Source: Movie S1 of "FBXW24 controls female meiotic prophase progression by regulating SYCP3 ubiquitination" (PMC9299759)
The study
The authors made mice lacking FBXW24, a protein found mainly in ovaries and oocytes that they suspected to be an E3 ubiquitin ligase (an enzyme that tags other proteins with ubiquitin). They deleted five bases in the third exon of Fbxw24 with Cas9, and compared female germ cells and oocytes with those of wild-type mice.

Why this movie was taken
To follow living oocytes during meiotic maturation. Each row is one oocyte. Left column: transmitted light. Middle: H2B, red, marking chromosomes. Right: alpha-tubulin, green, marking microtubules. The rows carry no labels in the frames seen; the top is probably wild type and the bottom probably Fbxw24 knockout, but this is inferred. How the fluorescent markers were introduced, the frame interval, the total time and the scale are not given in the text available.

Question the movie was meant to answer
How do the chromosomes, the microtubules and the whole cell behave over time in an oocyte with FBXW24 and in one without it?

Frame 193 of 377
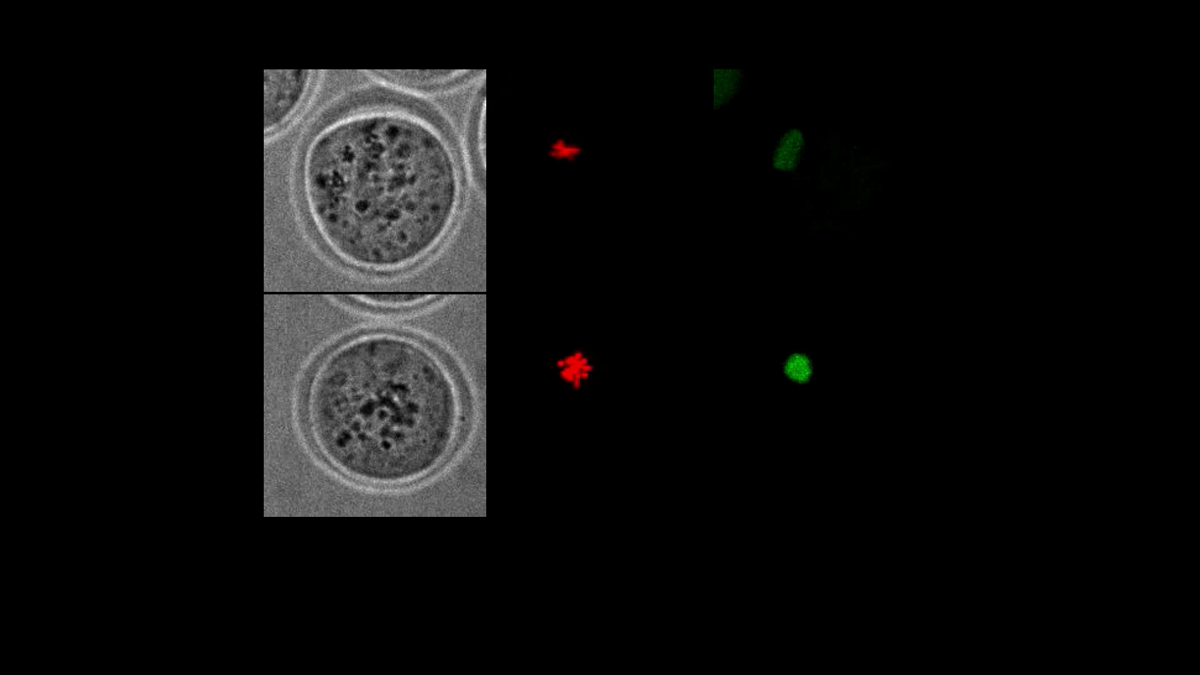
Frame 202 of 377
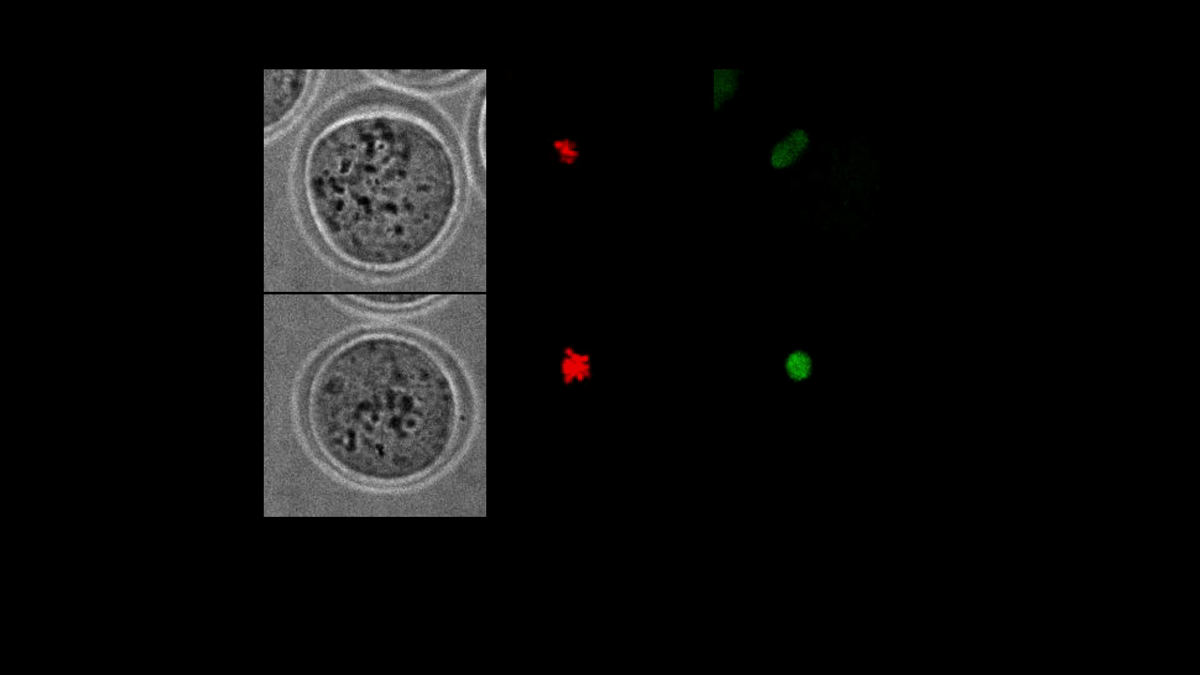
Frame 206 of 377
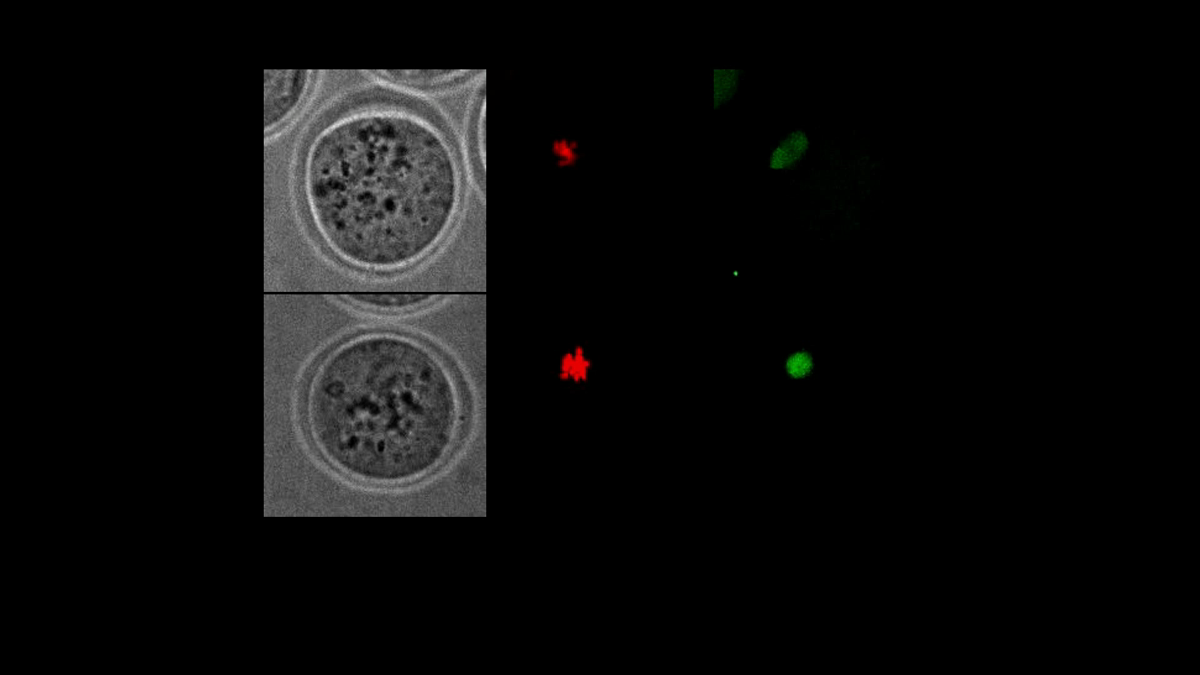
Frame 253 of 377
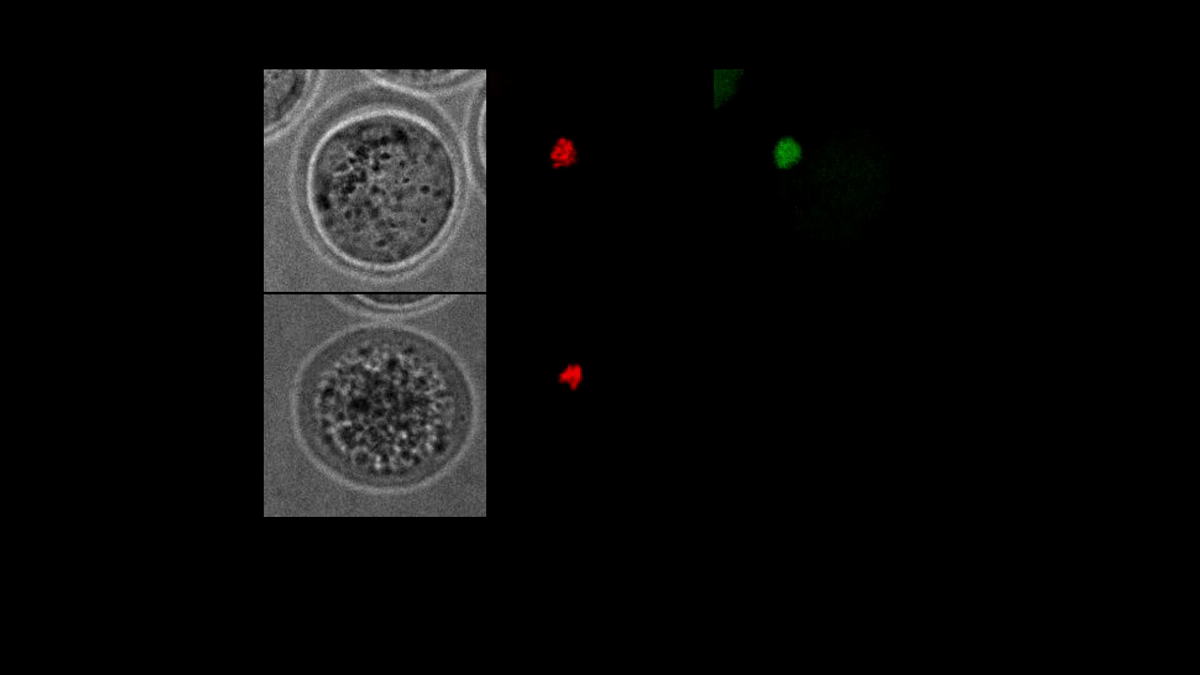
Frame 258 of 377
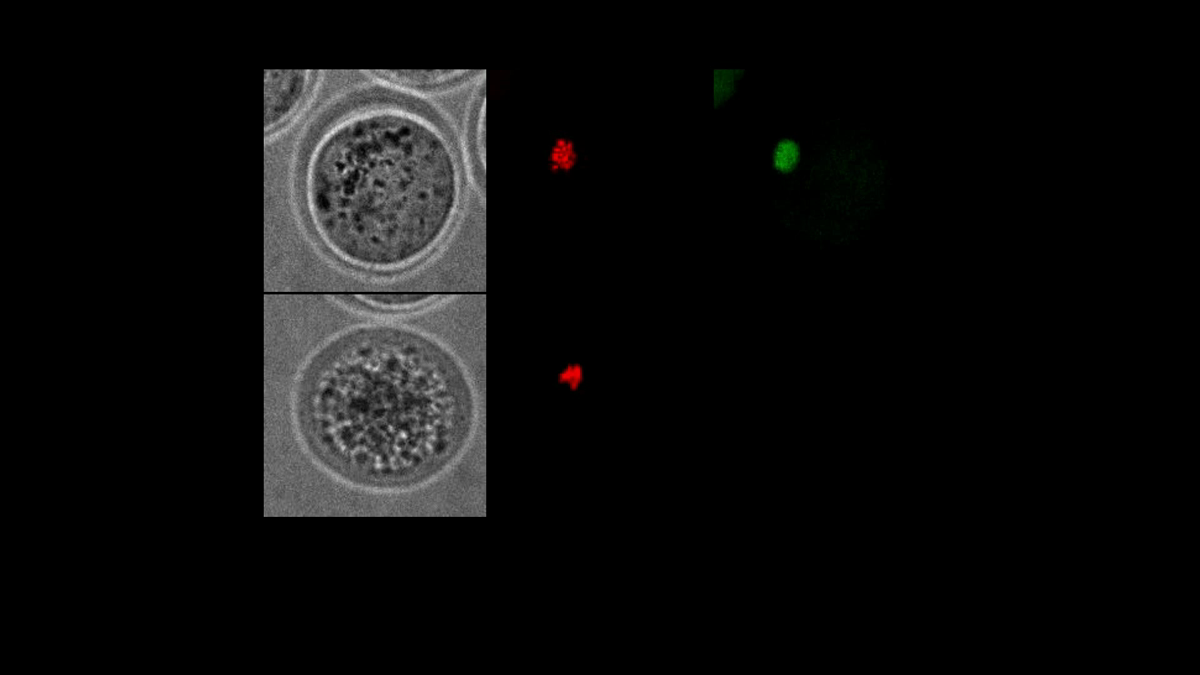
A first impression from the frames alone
Spindle shrinkage and chromosome loosening precede membrane rupture. Seen: the alpha-tubulin array is rounded and bright at 202-206, and by 225 it is smaller, dimmer and pointed. The bivalents spread into a looser row and the cell swells toward the zona, while a sharp cell margin is still visible. By 236 the margin and tubulin are gone. Inference: microtubule and volume homeostasis failed before lysis, as ATP or ion-pump failure or a calcium rise would produce. A purely mechanical rupture would not be expected to show this warning phase. It may be a readable sign of death in an oocyte that had a well-built spindle.

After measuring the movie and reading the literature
Dying mouse egg swells as its spindle fades
In the one mutant mouse egg cell filmed, about seven pictures before it burst, the cell swelled by about a quarter in volume while the microtubule spindle holding its chromosomes faded away, which looks like ordinary swelling-type cell death caught step by step.

What cannot be settled comes first. One oocyte dies in this movie and no other movie repeats the assay (0 of 4). There is no membrane dye, calcium or ATP reading, and no z-stack. Cause and generality are therefore untested.

What is seen is clear in that one cell, labelled knockout in Figure 1S. Its radius is steady for 26 images. From frame 208 to 234, seven images, it rises without reversal by two independent edge measures, about 26% in estimated volume, with the margin still sharp. By the next image the margin and spindle signal are gone. The single surviving oocyte does not swell. The swollen cell only just exceeds its own size at the start of the movie, because it had shrunk early.

The spindle changes in two stages. From 182 to 212 the outline shortens and rounds, and summed tubulin drops 27%, yet brightness rises. I read this as tilt or compaction, but some early microtubule loss is not excluded. From 212 to 234 tubulin drops 79%, whatever threshold is used up to 15, and more at a high one. H2B drops 23% over the same images, so a focal contribution is possible; granule sharpness does not change. The upper spindle brightens, which excludes bleaching. Chromosome loosening is slight: one brief 10% rise in span, then contraction, with solidity inside its earlier range.

So swelling is detected before or with the dimming. The first reader's order, microtubule failure ahead of lysis by a metabolic route, is not shown, and a gradual phase does not exclude a slow membrane leak. Swelling-type, oncotic death is the best description of this cell, about 75%. The trigger could be genotype, handling, injection or light.

The paper describes the sequence as complete failure of homologue separation. Figure 1S prints the swollen, small-spindle stage at 11 h and lysed panels to 18 h without comment in the text read. The cell was lysed about twelve images before its control separated chromosomes, so this recording alone cannot say whether it would have divided. The separate polar-body counts (Figure 1N) are unaffected. Eleven supplementary figures were opened and none shows live oocytes; six files were not opened, including presumably Supplementary Figure 1.

Swelling with membrane breach is measured in dying frog eggs (PMC9774297), and mouse eggs with sustained calcium lyse within two hours (PMC7846092). What remains is one joint time course of volume and spindle: a new case of a known kind, useful mainly as a caution about this recording.

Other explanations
Slow membrane leak as the primary event versus ATP, ion-pump or calcium failure: both lie inside the best explanation and cannot be separated; roughly even.
Early microtubule failure before swelling (first reader's order): about 20%. For: integrated tubulin falls 27% over 182-212. Against: peak brightness rises then, and dimming starts at 217, after swelling.
Spindle tilting or leaving focus as the whole cause of dimming at 212-234: about 10%. For: H2B also falls 23%, centroids move, no z-stack, H2B display is near its ceiling. Against: tubulin falls 79%, granule sharpness unchanged; brightfield sharpness does not test the spindle's own z-position.
Bleaching or display scaling: about 3%; the upper spindle brightens in the same images. Background brightness steps at 155, 206 and 258. One coincides with swelling onset, but the 155 step did not shift the radius.
Medium becoming dilute: about 5%; the neighbour's visible edge stays put, though only a strip is seen.
Simple dilution by swelling: too small, 26% volume versus 79% loss.
Anaphase or meiotic exit: about 1%; no segregation or furrow.

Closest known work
Nearest opened: PMC9774297 (passages read). Peroxide-overactivated Xenopus eggs die by a Ca2+-dependent non-apoptotic route with egg diameter increase, ATP loss and membrane breach within 1 h. Same: swelling as part of egg death. Differs: frog eggs, strong peroxide, no spindle followed.
PMC7846092 (passages read): mouse eggs with a sustained Ca2+ rise in Sr2+ medium lyse within 2 h. Same: mouse egg lysis on a similar time scale. Differs: MII eggs; neither volume nor spindle in the passages read.
PMC3513597 (abstract only): oncosis as Na+ influx and volume increase leading to rupture; review, other cells.
Left as new: only the joint time course of volume and spindle tubulin in one mouse MI oocyte. Ten title/abstract searches found none; incidental panels would be missed.

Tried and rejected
First crops used a wrong row boundary; numbers discarded. Chromosome loosening rejected as a robust sign. Bleaching rejected using the upper oocyte. Tubulin release into the cytoplasm could not be tested: display is black-clipped. Post-lysis radii rejected: two edge methods disagree there (84 versus 62 px). Re-test with a second edge method, three tubulin thresholds, two H2B thresholds and granule sharpness kept the main result.

